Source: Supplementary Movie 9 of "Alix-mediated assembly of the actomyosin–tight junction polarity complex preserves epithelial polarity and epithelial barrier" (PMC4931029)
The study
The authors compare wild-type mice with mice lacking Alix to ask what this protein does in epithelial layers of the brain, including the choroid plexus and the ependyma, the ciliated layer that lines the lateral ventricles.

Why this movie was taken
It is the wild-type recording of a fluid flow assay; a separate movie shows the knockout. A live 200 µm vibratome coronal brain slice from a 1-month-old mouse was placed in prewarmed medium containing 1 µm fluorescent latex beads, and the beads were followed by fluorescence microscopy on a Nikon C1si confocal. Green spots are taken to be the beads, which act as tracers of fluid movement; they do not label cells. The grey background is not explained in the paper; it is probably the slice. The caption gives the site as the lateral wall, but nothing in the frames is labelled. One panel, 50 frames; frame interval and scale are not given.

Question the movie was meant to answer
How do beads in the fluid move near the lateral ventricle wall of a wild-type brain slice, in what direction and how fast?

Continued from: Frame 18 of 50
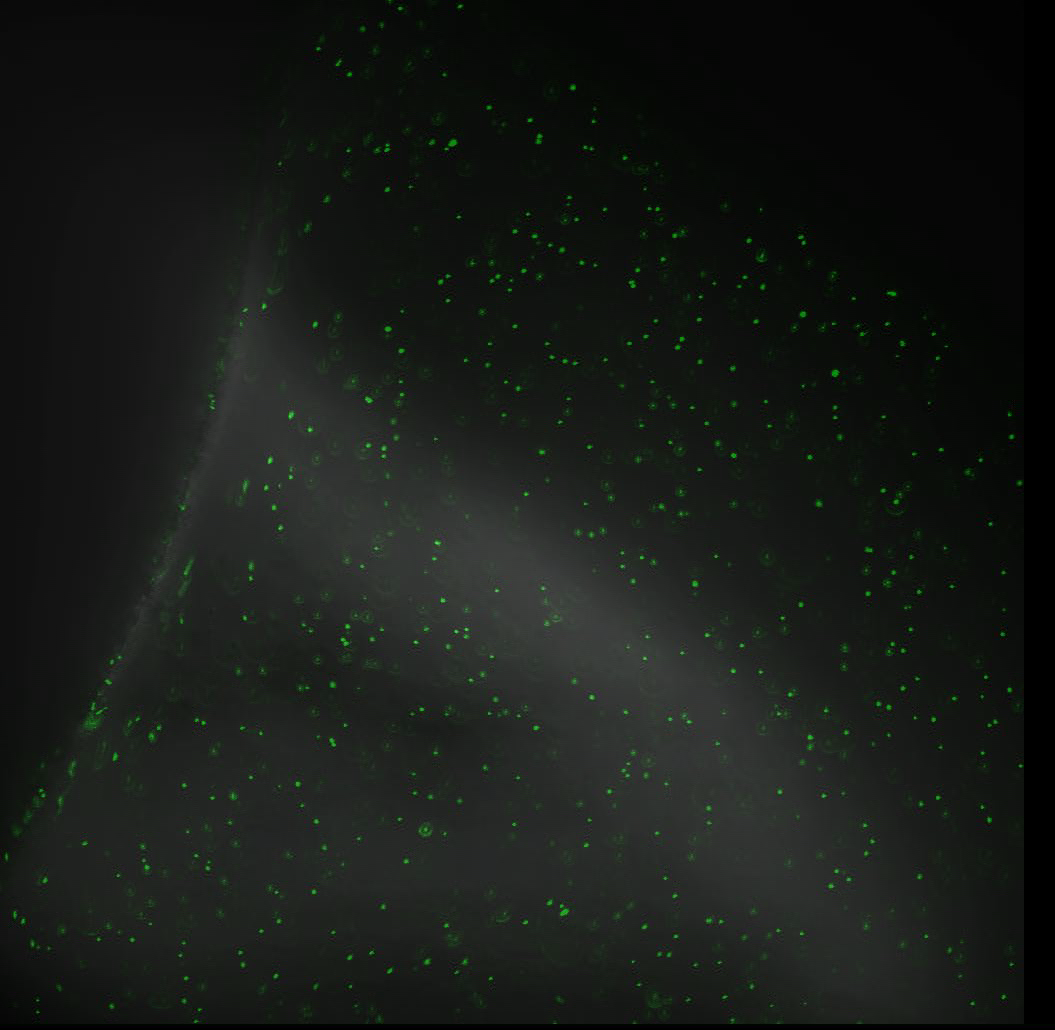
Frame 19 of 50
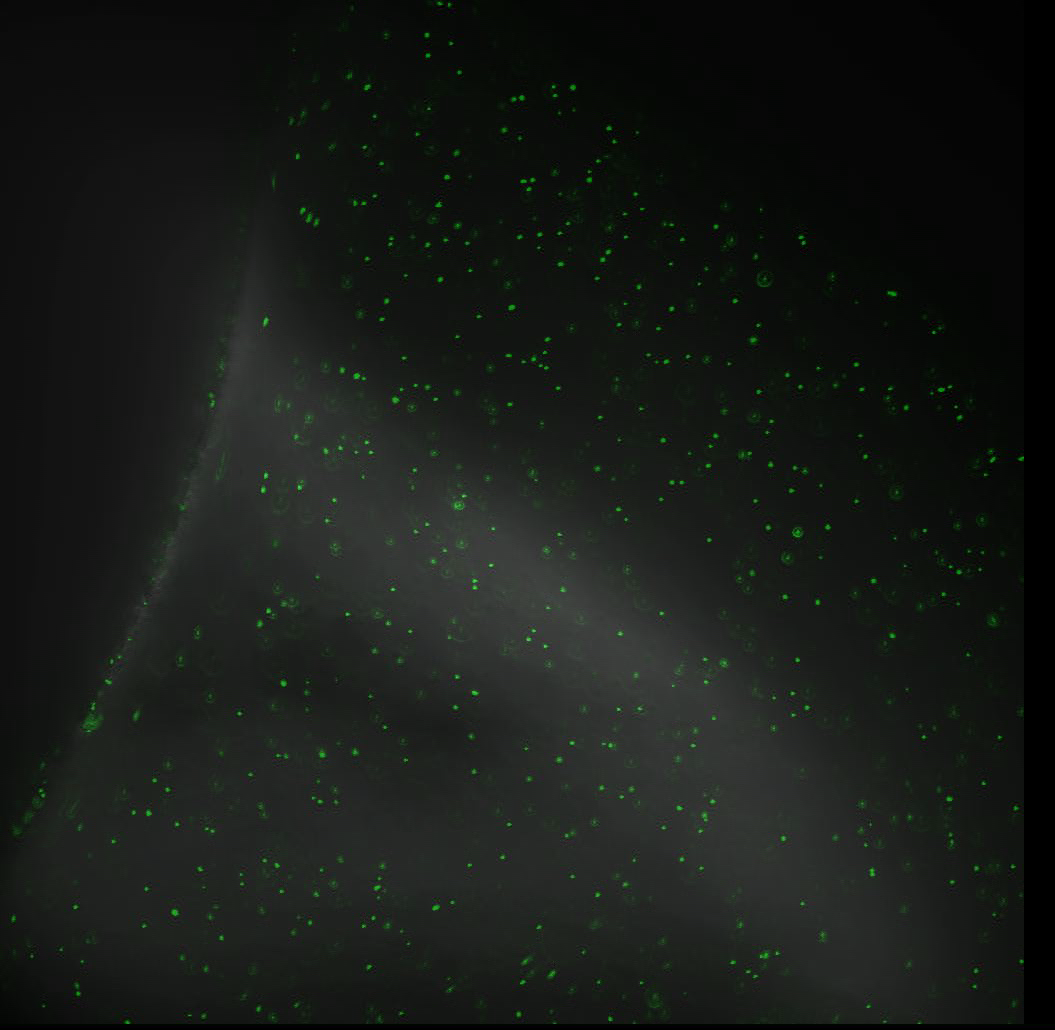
The ependyma probably still carries beads along its surface, but few happen to lie beside it now. The segmented streak above the stuck clump and most of the wall-aligned beads past it have gone within one interval, leaving a sparse strip with only a faint streak along the middle wall and a short, drawn-out bead higher up. The lower-middle strip usually holds only one or two free beads, so finding it empty is expected by chance. It shows neither that the cells swept it clear nor that cilia slowed, and this frame cannot test the speed gradient I proposed last time.

Near the upper wall, three slightly elongated beads form a short row slanting away from the surface. They could be a small group carried together, or one bead recorded repeatedly as it moved, so they are not good evidence for flow leaving the wall.

Oblique beads still lie at the lower edge of the fluid. Motion there continues, and a dish current or return flow remains a serious alternative to purely wall-driven movement. The clump and far-side beads stay fixed while the free beads rearrange; direction and speed remain unresolved.

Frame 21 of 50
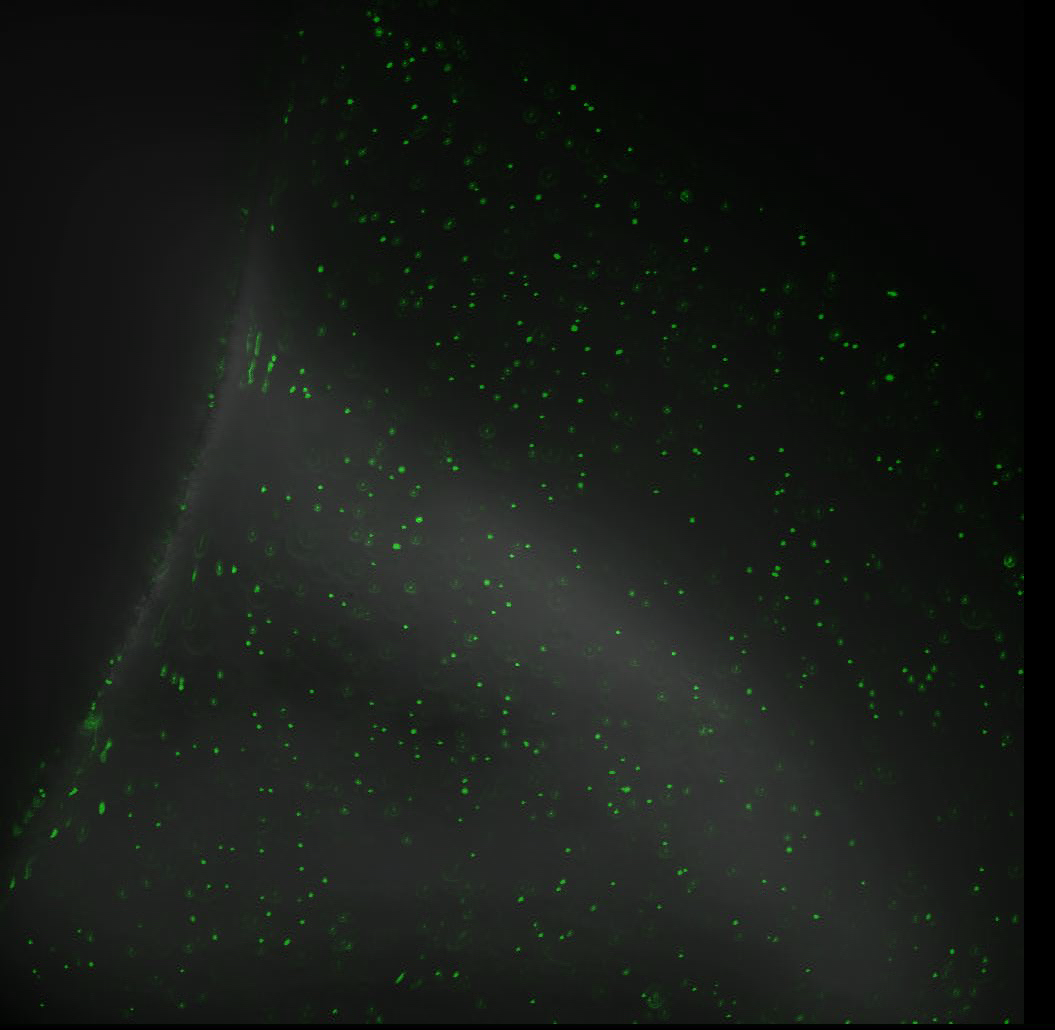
The ependyma probably keeps its near-wall stream running, and the strip that looked sparse now carries free beads again. Elongated ones appeared along the middle wall first, and now lie near the upper wall, the middle and past the stuck clump, all roughly following the local surface. With so few beads beside the wall, emptying and refilling is expected by chance and does not report on ciliary beating.

These beads also let me test the gradient again. On the upper-middle wall, several parallel streaks lie side by side: those nearest the surface are long, those slightly farther out shorter, and the next beads almost compact. This supports a fast surface layer dragging on slower fluid, as ciliary pumping should produce. In laser scanning, an object moving along with the scan looks longer and one moving against it shorter (PMC6610068), so streaks that are all long probably travel the same way. Which way depends on the scan direction, which is not given.

An oblique streak lies at the lower edge of the fluid, so a dish current or return flow is not excluded. The clump and far-side beads stay fixed. Direction and speed remain unresolved.

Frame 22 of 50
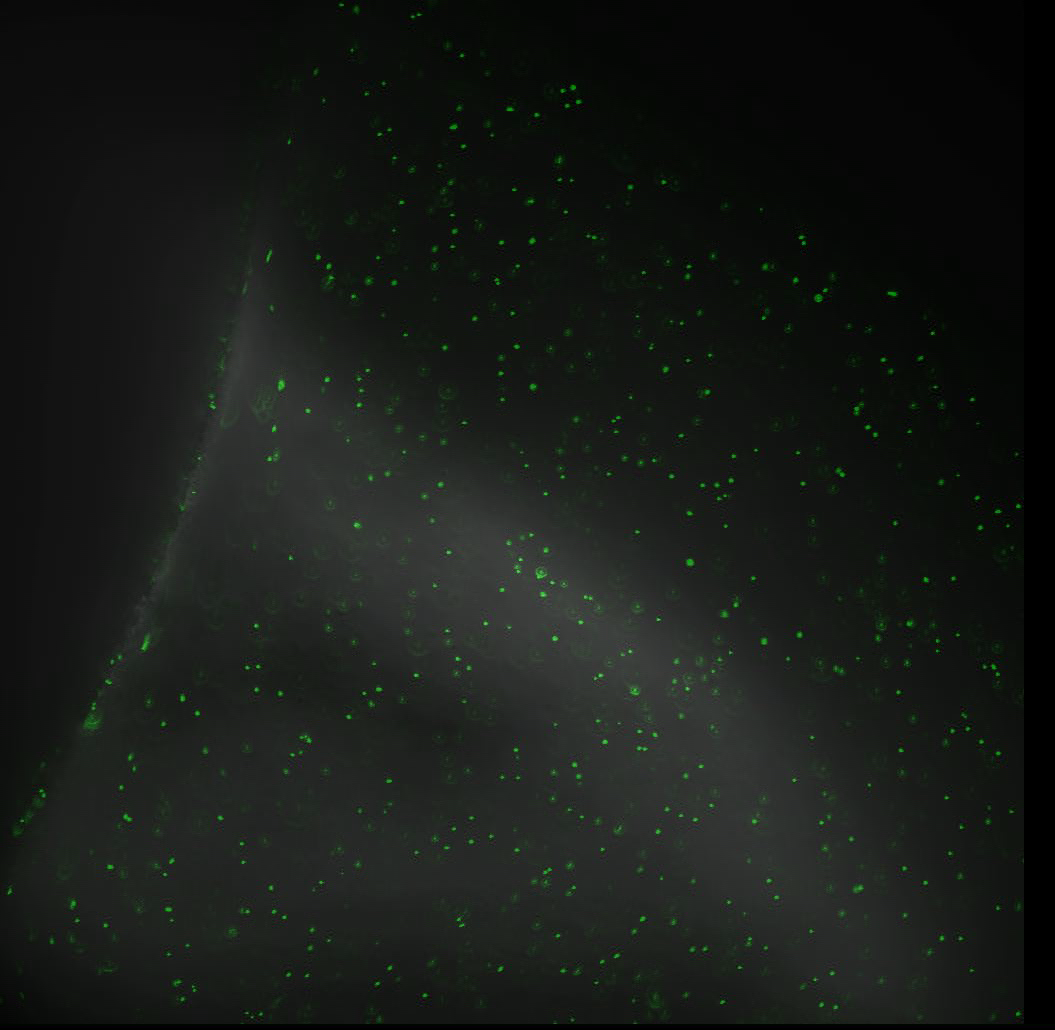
The ependyma probably still moves the fluid beside it, and the beads have changed places again. The side-by-side streaks at the upper-middle wall have gone within one interval, so those beads were being carried, not held by the cells. A few smeared, out-of-focus beads and compact ones occupy that stretch now. A bright streak has appeared against the wall just above the stuck clump, with a shorter one near the upper wall, both parallel to the surface. This fits continued ciliary pumping, but so few tracers cannot retest the gradient.

The open fluid has also exchanged its beads, so fluid far from the wall moves appreciably too, even where beads look compact. Compact shape is therefore not proof of slow flow. Some compact beads form short rows of three or four, but in a field this crowded such rows are expected by chance and need not be one bead recorded repeatedly.

Several beads at the lower edge still slant obliquely, so motion there continues although the long streak has gone. The clump and far-side beads stay fixed; direction and speed remain unresolved.

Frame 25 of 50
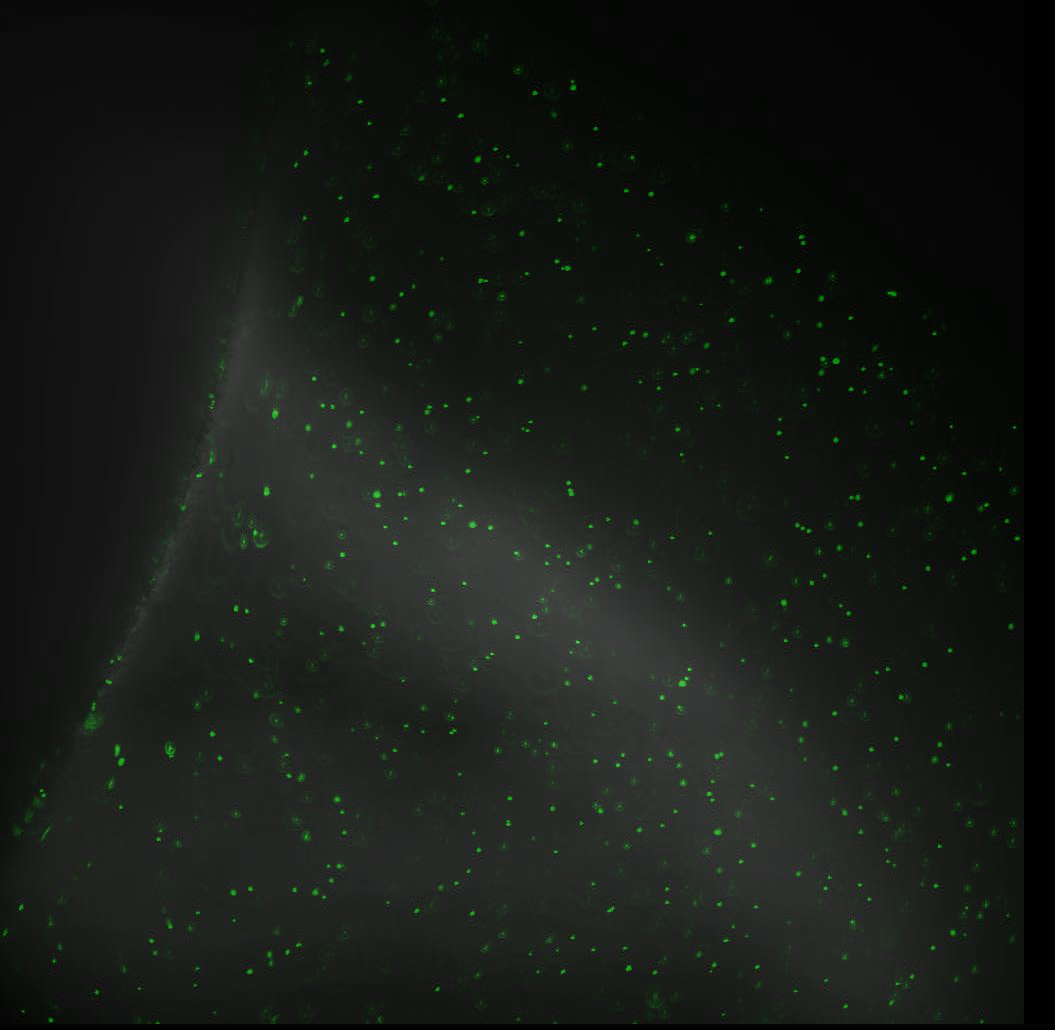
The ependyma probably kept driving its near-wall stream, and for the first time the sequence hints at a direction. Elongated beads lay beside the lower-middle wall first, then beside the stuck clump, and now lie past it, with a thin wall-parallel streak farther on. One group carried toward the lower end would explain this order, but the beads change shape and number, so separate beads entering the focal plane remain possible. The hint needs repeating before it counts as a direction, and speed remains unresolved.

Behind them, the strip against the lower-middle wall is nearly empty of free beads again. A little off the middle wall, several beads look crescent-shaped. Defocus probably contributes, since rings lie among them, so they are weak evidence for swirling or ciliary jostling.

The clump and far-side beads stay fixed while the open fluid rearranges throughout, so a wider circulation or dish current could still carry beads along the wall.

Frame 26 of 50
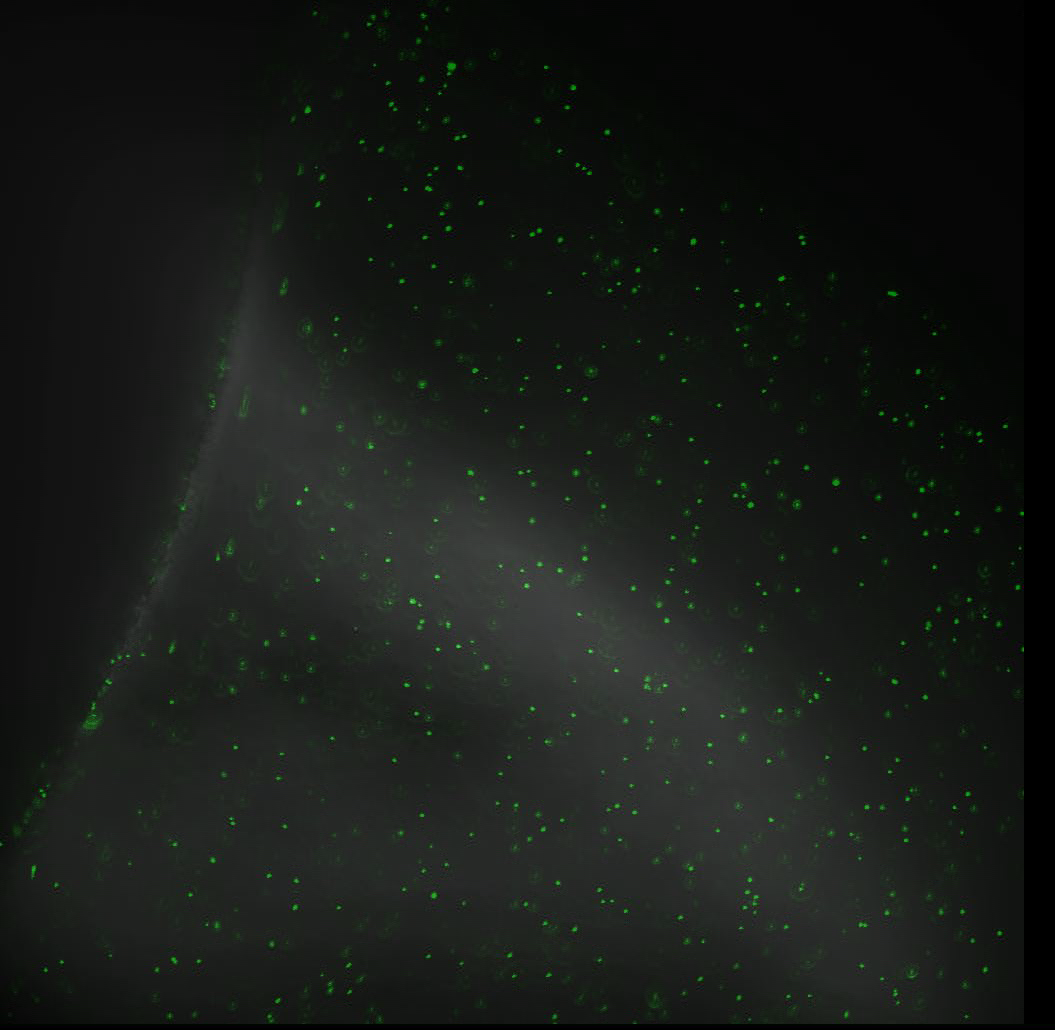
The ependyma probably still moves the fluid beside it, with the stream now best traced along the upper wall. Drawn-out beads are spaced along that stretch, following the surface, and a narrow streak lies just off the wall where it meets the middle stretch. Beads farther into the fluid are mostly compact or ringed, which fits a fast surface layer, though compact shape alone does not prove slow flow.

The group past the stuck clump has gone, leaving one short wall-aligned bead still nearer the lower end. This agrees with last frame's hint of transport that way, but the group could equally have left the focal plane, so direction stays provisional. The crescent-shaped beads off the middle wall have also gone, so cells were not holding them.

Free beads have rearranged across the open fluid, while the clump and several far-side beads stay fixed. A dish current remains possible, and speed cannot be measured.

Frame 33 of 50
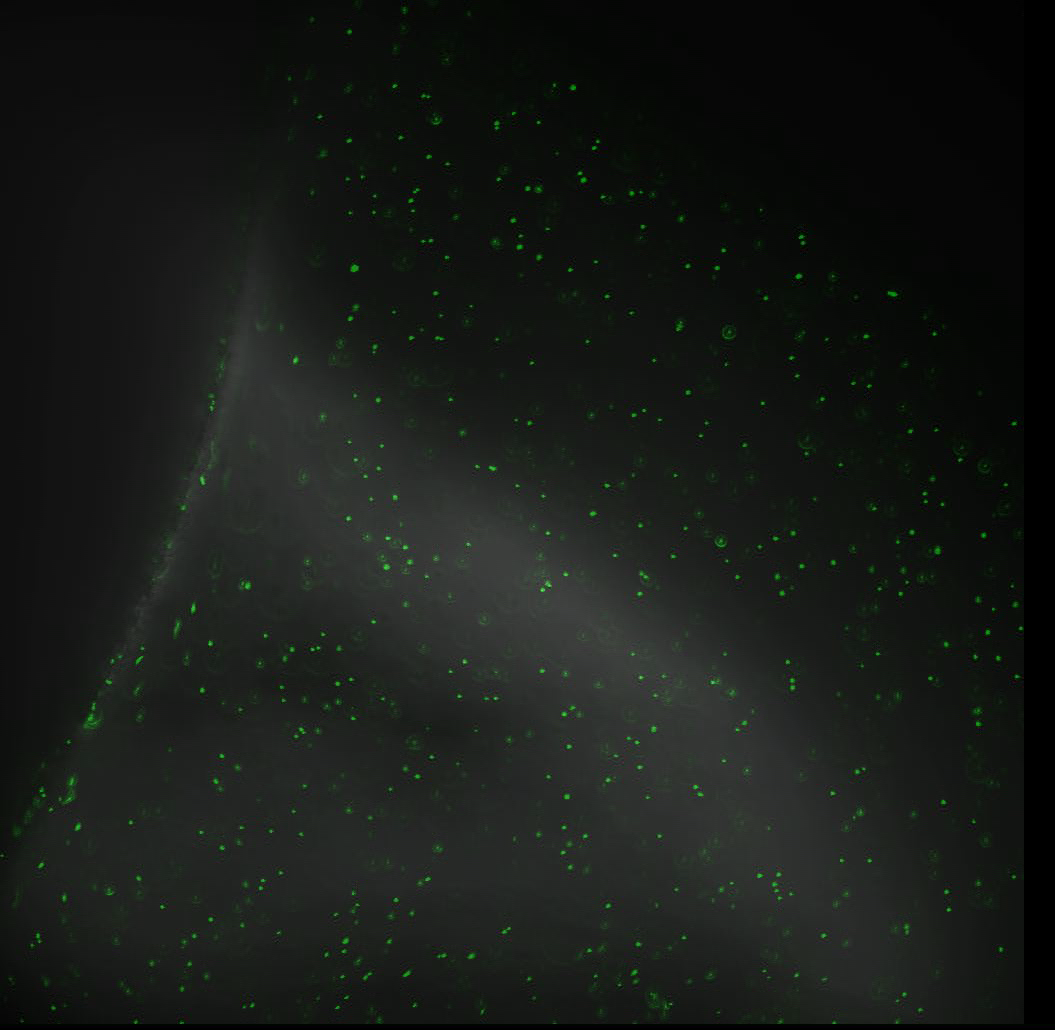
The ependyma probably still drives fluid along its surface, but these frames do not repeat the hint of direction from frame 25. A curved streak lay beside the stuck clump first, then a chain of streaks along the middle and lower-middle wall, then a single bright streak slightly closer to the upper end. Next, a drawn-out group lay off the upper-middle wall; one interval later bright beads sat at almost the same level, while faint streaks had appeared beside the lower-middle wall. No single direction of travel explains this order, so successive beads entering the focal plane are more likely than one group being followed.

Streaks now flank the wall above the stuck clump, and a bright, irregular group lies past it, while the upper wall is sparse. Nearly all remain parallel to the local surface, so the axis of flow is well supported even though its direction is not. Speed cannot be given without scale and interval.

Short oblique beads lie at the lower edge, where a longer oblique streak was also visible two intervals ago. With the clump and several far-side beads still fixed, the slice has not drifted, but a dish current could still contribute.

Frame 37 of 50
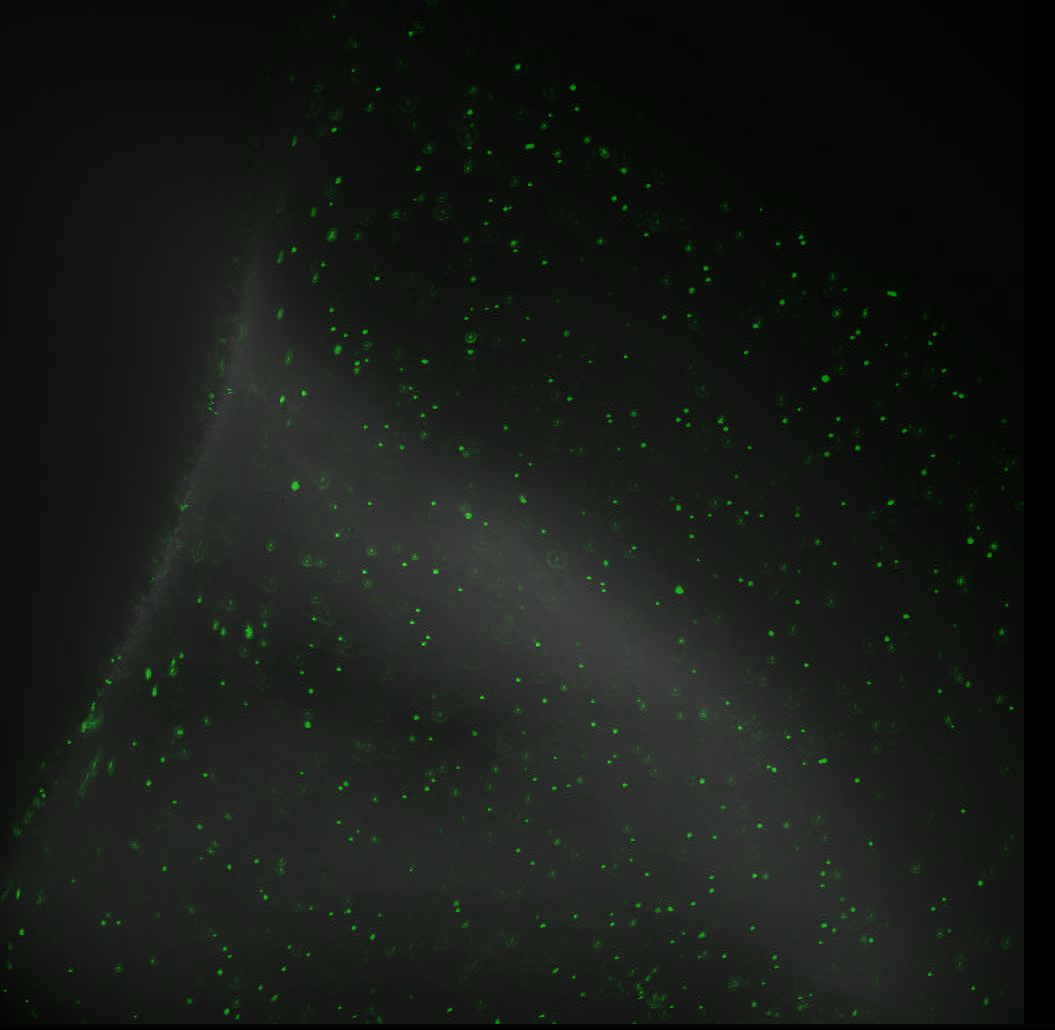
The ependyma probably keeps fluid moving along its surface, and an order like the one around frame 25 has appeared again. The near-wall strip first thinned out almost completely, then bright streaks appeared along the lower-middle wall. One interval later, elongated beads lie just above the stuck clump and several long, wall-parallel streaks lie past it. If these are the same beads, they were carried past the attached clump in one interval, toward the wall's lower end. Their number and shape differ, and with several beads scattered along the wall such a match is easy to find by chance; direction stays possible and speed unmeasured.

The upper wall, sparse before, now has many drawn-out beads following its slope, some well off the surface, before compact beads take over. The dragged layer may therefore be thicker there than the narrow stream I described lower down. Ciliary pumping pulling on neighbouring fluid would do this, but so would a wall-guided dish current. The fixed clump and far-side beads again rule out slice drift.

